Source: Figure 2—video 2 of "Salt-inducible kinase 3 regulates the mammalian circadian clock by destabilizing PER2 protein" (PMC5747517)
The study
The authors test what the kinase SIK3 does in the mouse circadian clock, using Sik3 knockout mice, cultured brain slices containing the suprachiasmatic nucleus (SCN, the master circadian clock), cultured cells and biochemistry.

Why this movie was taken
It is the knockout half of a pair; the other movie shows a Sik3+/+ slice. Filmed here is one SCN slice, 300 µm thick, from an adult Sik3-/- mouse carrying Per2::Luciferase knock-in alleles (Per2Luc/Luc), kept alive on a membrane in culture medium. The signal is greyscale bioluminescence, not fluorescence: brighter means more PER2-luciferase fusion protein, a core clock protein. Single panel. Each image is a 55 min exposure; the caption says 3 consecutive days (the methods say five). There is no printed clock or scale bar. The file has 229 frames but only about 85 distinct images, so many frames are repeats.

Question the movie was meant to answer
Without SIK3, how does the PER2-luciferase signal of individual cells change over days, and how does its timing compare between cells across the slice?

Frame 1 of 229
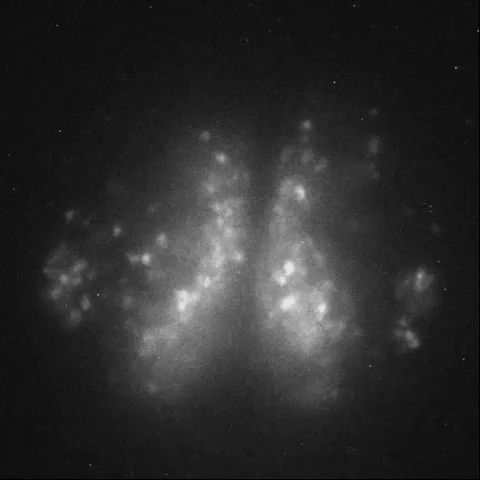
The two suprachiasmatic nuclei lie either side of the third ventricle, the dark midline cleft, with the optic chiasm presumably beneath them. Each SCN neuron runs its own clock: CLOCK and BMAL1 switch on Per and Cry genes, PER and CRY proteins build up and shut off that transcription, and the cycle restarts once kinases such as CK1 have marked PER for degradation. In wild-type SCN, VIP signalling and other neuronal coupling hold thousands of these clocks near one period, with ordered phase differences between regions. This slice lacks SIK3, so it asks whether a kinase missing from the network alters the PER2 rhythm within cells, or the agreement between them.

At the start, PER2-luciferase is present in both nuclei but unevenly. A few cells or tight clusters in the mid-to-ventral part and along the ventricular side hold much more PER2 than the diffuse glow around them, much of which probably comes from cells deeper in the thick slice. Scattered cells above the nuclei and clusters far lateral, of uncertain identity, also express it. Such unevenness could mean different clock phases, but also different expression levels, cell health or depth; one exposure cannot separate these. Only each cell's rise and fall will.

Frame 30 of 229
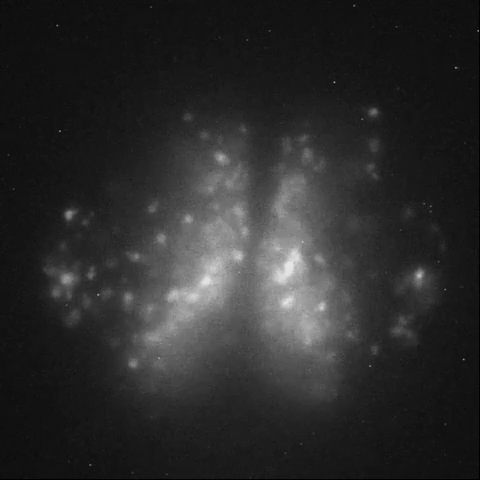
Individual cells are moving through different parts of the PER2 cycle at the same time, while the slice as a whole changes by only about 3% over roughly 10 h (estimated from the number of distinct exposures). PER2 falls gradually in the mid-ventral cluster of one nucleus and in a strong dorsal periventricular cell of the other. In that second nucleus the central tissue gains about 11%, as cells at the top of its central cluster brighten. PER2 also builds up in a far-lateral cell and a dorsolateral cell, and a cell at the ventrolateral edge rises to a peak and then begins to decline. Neighbours within the nuclei also diverge, some fading as others appear.

In falling cells, PER2 degradation probably outpaces synthesis; in rising cells, synthesis is ahead. Wild-type SCN has regional phase differences too, but in the matched wild-type slice the whole tissue swings together, roughly halving between crest and trough. The mixture here therefore shows unusually broad phase dispersion, though the lateral cells may lie outside the SCN. Whether the faded cells recover will separate cycling from declining health.

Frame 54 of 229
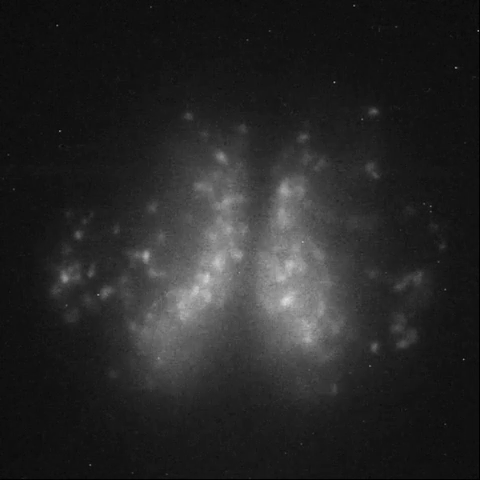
Most of both nuclei now loses some PER2 together, a shallow shared fall of about 12% over roughly another 8 h (estimated from distinct exposures), while single cells keep their own schedules within it. In one nucleus the central cluster, which had just been gaining, turns over and fades as a cell just below it stays PER2-rich and cells in the dorsal periventricular strip brighten. In the other, a cell on the ventricular edge builds up PER2, peaks and fades within the interval, and the ventrolateral-edge cell that had begun to decline is now almost dark.

Laterally, several cells lose PER2 as a nearby one brightens. That cell was bright at the start and nearly dark at about 10 h, so it has come back about 20 h after it was last high: an early sign that a faded cell can cycle rather than fail.

The shared fall suggests that some common timing survives, but it is far smaller than the roughly twofold wild-type swing, and opposing changes in close neighbours show loose agreement between clocks. Weakened coupling or differing cell periods could both produce this.

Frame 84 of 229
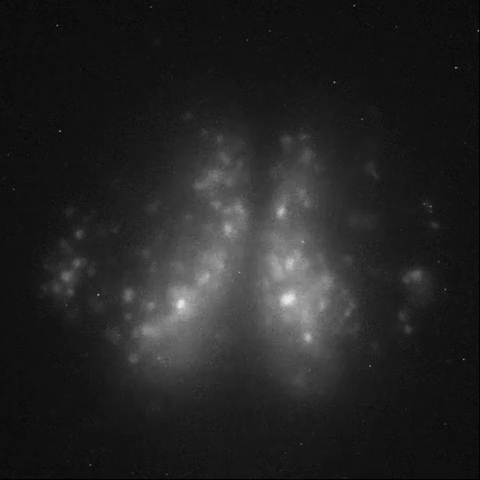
Some cells have come round to a second PER2 peak, while the rest remain spread across the cycle over roughly another 10 h (estimated from distinct exposures). Several lateral and ventrolateral cells, and one beside the ventricle, that peaked early and went dim now peak again 18–20 h after their first peak. The central cluster that faded earlier also begins to regain PER2. Repeated rises in the same cells make cycling, rather than general decline, the better reading.

The ventral nuclei hold other cells building up PER2. In one nucleus, the PER2-rich cell below the central cluster climbs further, and a dorsal periventricular cell sharpens into a peak as cells just above it fade. In the other, a mid-ventral cell rises over the first half and then holds high, while much of the strip toward the ventricle dims. A lateral cell steadily loses its PER2 as another, more ventral, gains.

Part of this is regional, as in wild-type phase waves, but opposite trends in close neighbours still show loose agreement. The matched wild-type slice keeps its tissue nearly in phase, which makes loss of SIK3 a reasonable suspect, though one slice of each genotype cannot prove it.

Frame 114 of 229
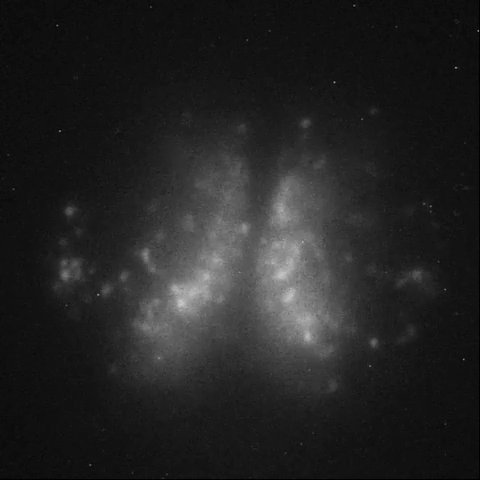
Both nuclei pass a shallow shared crest about 35 h into the recording, yet within it the slice trades one set of PER2-rich cells for another over roughly 10 h (estimated from distinct exposures). In one nucleus, the dorsal tissue holds or gains PER2 for the first few hours, then its clusters fade until little but diffuse glow remains. The mid-ventral cell that held high also declines, while cells immediately around it gain PER2, turning one dominant cell into a more even cluster. A periventricular cell fades early. The ventricular-edge cell that peaked and faded on the first day rises again, about 25 h after that peak, and a lateral cell brightens near the end.

In the other nucleus, the brightest mid-ventral cell and the sharp dorsal periventricular cell both decline. The central cluster and the tissue around the dorsal cell gain PER2, a ventrolateral cell emerges and stays bright, but the tissue at the very top of the nucleus falls, as it does across the ventricle.

The dorsal difference between sides is thus confined to a patch beside the ventricle, which points to local phase differences rather than a lag of one whole nucleus. In the returning cell, synthesis has probably overtaken degradation again, as one turn of the feedback loop would require.

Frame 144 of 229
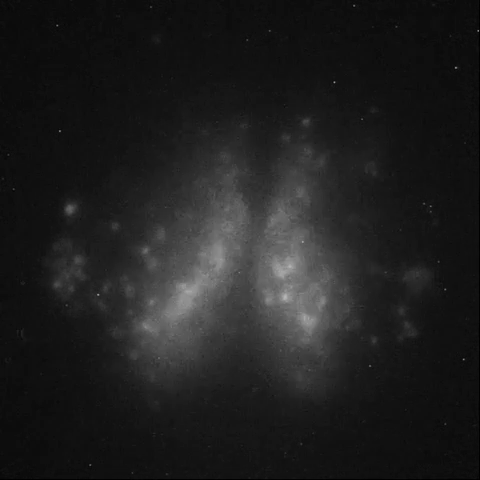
PER2 falls across most of both nuclei after the shared crest, by about 15% overall in roughly 10 h (estimated from distinct exposures), about twice what the slow dimming of the recording would give. One nucleus loses about 19% and comes close to a trough of its own. In it the dorsal periventricular patch that had been gaining PER2 now loses it steadily, as does the dorsal tissue across the ventricle; it appears to run about 3 h behind, whereas tissue just dorsal to it does not lag. Its central cluster stays PER2-rich while a small cell group beside the ventricle emerges below it.

The other nucleus falls less. Its mid-ventral cluster declines as tissue along the strip toward the ventricle gains PER2 and then fades slightly, leaving a smoother band, and its ventrolateral end holds nearly steady. The ventricular-edge cell that had returned is soon dark again. Laterally, the ventrolateral cell fades as a neighbouring group peaks, and the far-lateral cluster loses its brightest cells while a cell above it brightens.

The common fall and the smooth band suggest that some local phase order survives, probably through residual coupling, whereas the opposing lateral neighbours suggest weak agreement there.

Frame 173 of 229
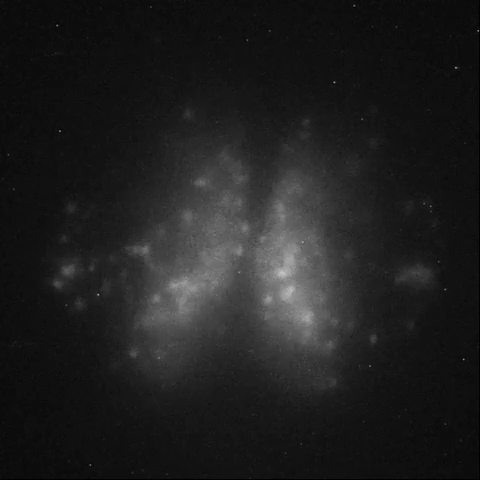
Most of the SCN is gaining PER2 again while the ventrolateral sector of one nucleus loses it, over roughly 10 h (estimated from distinct exposures). In the gaining nucleus, the central cluster first softens, then a column of cells there, the small group below it and the tissue around them climb together in the second half, by about 7% overall. The dorsal tissue across the ventricle rises with it, by roughly 15–20%. This second shared crest comes about a day after the last one. A dorsal periventricular cell also re-emerges where one faded earlier, possibly a second cycle of the same cell.

The odd one out is the ventrolateral part of the banded nucleus, which drops about 20% as the smooth band breaks up. Its mid-ventral cells stay PER2-rich, separate cells appear at the lateral edge, and the ventricular-edge cell brightens for a third time, about 21 h after its second peak. Far laterally, the cell that had just brightened fades steadily as cells in the cluster below gain PER2.

The split therefore runs through one nucleus rather than between the two: dorsal and central clocks keep rough company across the midline while a ventrolateral group is close to opposite in phase. Renewed accumulation this late argues against general decline.

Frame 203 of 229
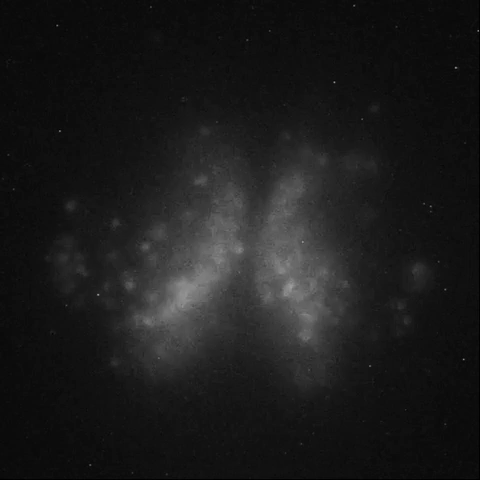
PER2 falls through one nucleus and the dorsal part of the other, while the ventrolateral sector that had been losing it now gains, over roughly 10 h (estimated from distinct exposures). In the first nucleus, the central column fades early and the small group beside the ventricle follows. A ventral-edge group stays PER2-rich longer before declining, and the re-emerged dorsal periventricular cell blends into its surroundings. Across the ventricle the dorsal tissue falls with it, by about a quarter. Degradation has probably overtaken synthesis in these regions, in staggered order.

In the banded nucleus, the ventral and mid-ventral tissue rises or holds against this fall and fills in a smooth band about 22 h after the last one. That return suggests a tissue-level cycle with some local coupling. Its timing, nearly opposite to the matching ventral tissue across the midline, again sets one ventrolateral group apart, rather than one nucleus lagging the other.

Lateral cells remain poorly aligned: the far-lateral cluster loses its brightest cells while a cell above it and several nearer the nucleus brighten. The wild-type slice shows no such split between regions, though a single slice per genotype leaves slice angle and preparation as other causes.

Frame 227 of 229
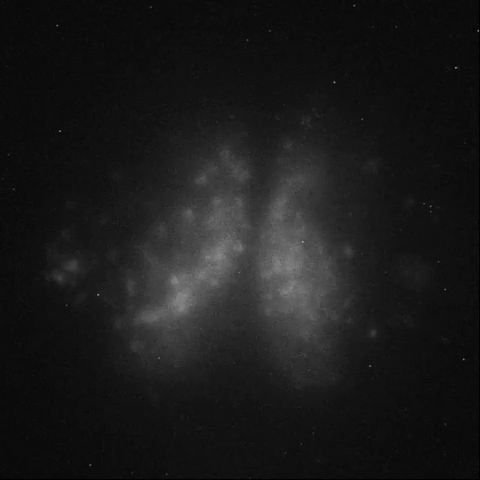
The slice settles into a shallow low in which clocks still divide into risers and fallers, over roughly 8 h (estimated from distinct exposures). In the nucleus that rebuilt its ventral band, PER2 falls by about 12–16% along the band's ventral half, leaving a persistent mid-ventral cell and one newly risen beside it. Its dorsal periventricular clusters gain PER2 meanwhile, starting what looks like another turn of their roughly daily rise. In the other nucleus, the ventral-edge group loses PER2 as the central tissue stops falling and fills in more evenly.

Far laterally, the cluster regains PER2-rich cells as the cell above it goes dark, repeating the exchange seen about 18–20 h earlier. If these are the same cells, both are cycling but stay nearly opposite in phase, which fits persistent rhythms with weak mutual alignment better than failing health.

Over the whole recording, about four in five of the resolvable cells fit a rhythm with a median period near 23 h, and their peaks are spread right round the cycle. PER2 feedback therefore keeps running without SIK3; what is poor is agreement between cells. Different cell periods or weakened coupling could each explain that.

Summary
Each SCN neuron runs a feedback clock: CLOCK–BMAL1 drives Per and Cry, PER–CRY complexes repress that drive, and PER is then degraded. Coupling normally aligns these clocks. In this slice without SIK3, PER2-luciferase rose and fell on many schedules over about 77 h (times estimated from distinct exposures). Most resolvable cells kept cycling: one lateral cell had already returned by 18–20 h, others peaked a second time by about 28 h, and a ventricular-edge cell peaked three times, at intervals of about 25 and 21 h. Their sum left only a shallow slice-wide rhythm, with crests near 11, 36 and 60 h in both nuclei and a swing of about 4% either side of the trend. Dorsal and central tissue roughly followed those crests, while the ventrolateral sector of one nucleus ran nearly opposite, with its band re-forming about 22 h after its earlier appearance. By 77 h the slice was about half as bright and had fewer sharply PER2-rich cells.

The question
Largely answered for this slice. About four in five of 108 resolvable cells fit a rhythm, with a median period near 23 h (middle half 21.5–25 h), so single-cell PER2 cycles persist without SIK3. Their peaks are spread almost evenly round the cycle, and close neighbours can move oppositely (frames 30–84). In the matched wild-type slice the tissue is almost perfectly aligned: it swings about 30% either side of its trend and roughly halves from crest to trough. Tissue-level phase agreement, on a scale where 1 is perfect, is about 0.45 here and 0.99 there. Some order survives, in the shallow shared crests and the bands. Glow from deeper cells overlaps, too few wild-type cells stand out to compare cell by cell, three cycles give rough periods, and one slice per genotype cannot by itself tie the dispersion to SIK3. Slices lacking the VIP receptor also have fewer, weaker and less synchronized single-cell rhythms (PMC4642707), so lost coupling alone could produce such a picture.

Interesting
First, the main split is not between the nuclei but within one: its ventrolateral sector peaks at about 6, 28, 47 and 69 h, against 15, 38 and 61 h in the matching tissue across the midline. Intervals near 21 h and 23 h suggest different periods. Rat SCN slices contain short- and long-period regions that normally synchronize (PMC9578605), so SIK3 loss might let such regions drift apart, or the slice may be cut at an angle. High confidence in the phase difference, low in the cause. Map regional periods in several slices of each genotype.

Second, far-lateral groups, probably outside the SCN, differ: one still holds PER2-rich cells at frame 227, whereas its counterpart across the midline has almost faded. They may be weakly coupled hypothalamic clocks, with one side damping, dying or simply near a trough. Moderate confidence in the difference, low in its meaning. Record longer, then stain for AVP, VIP and cell-death markers.

Third, bright single cells become fewer while diffuse glow persists (frames 1, 173, 227). The slice dims about 18% a day, and successive wild-type crests about as fast, so luciferin loss or culture age is likelier than SIK3 loss. High confidence in the change, moderate in that reading. Refresh luciferin, measure single-cell amplitude, and test whether forskolin restores peaks.

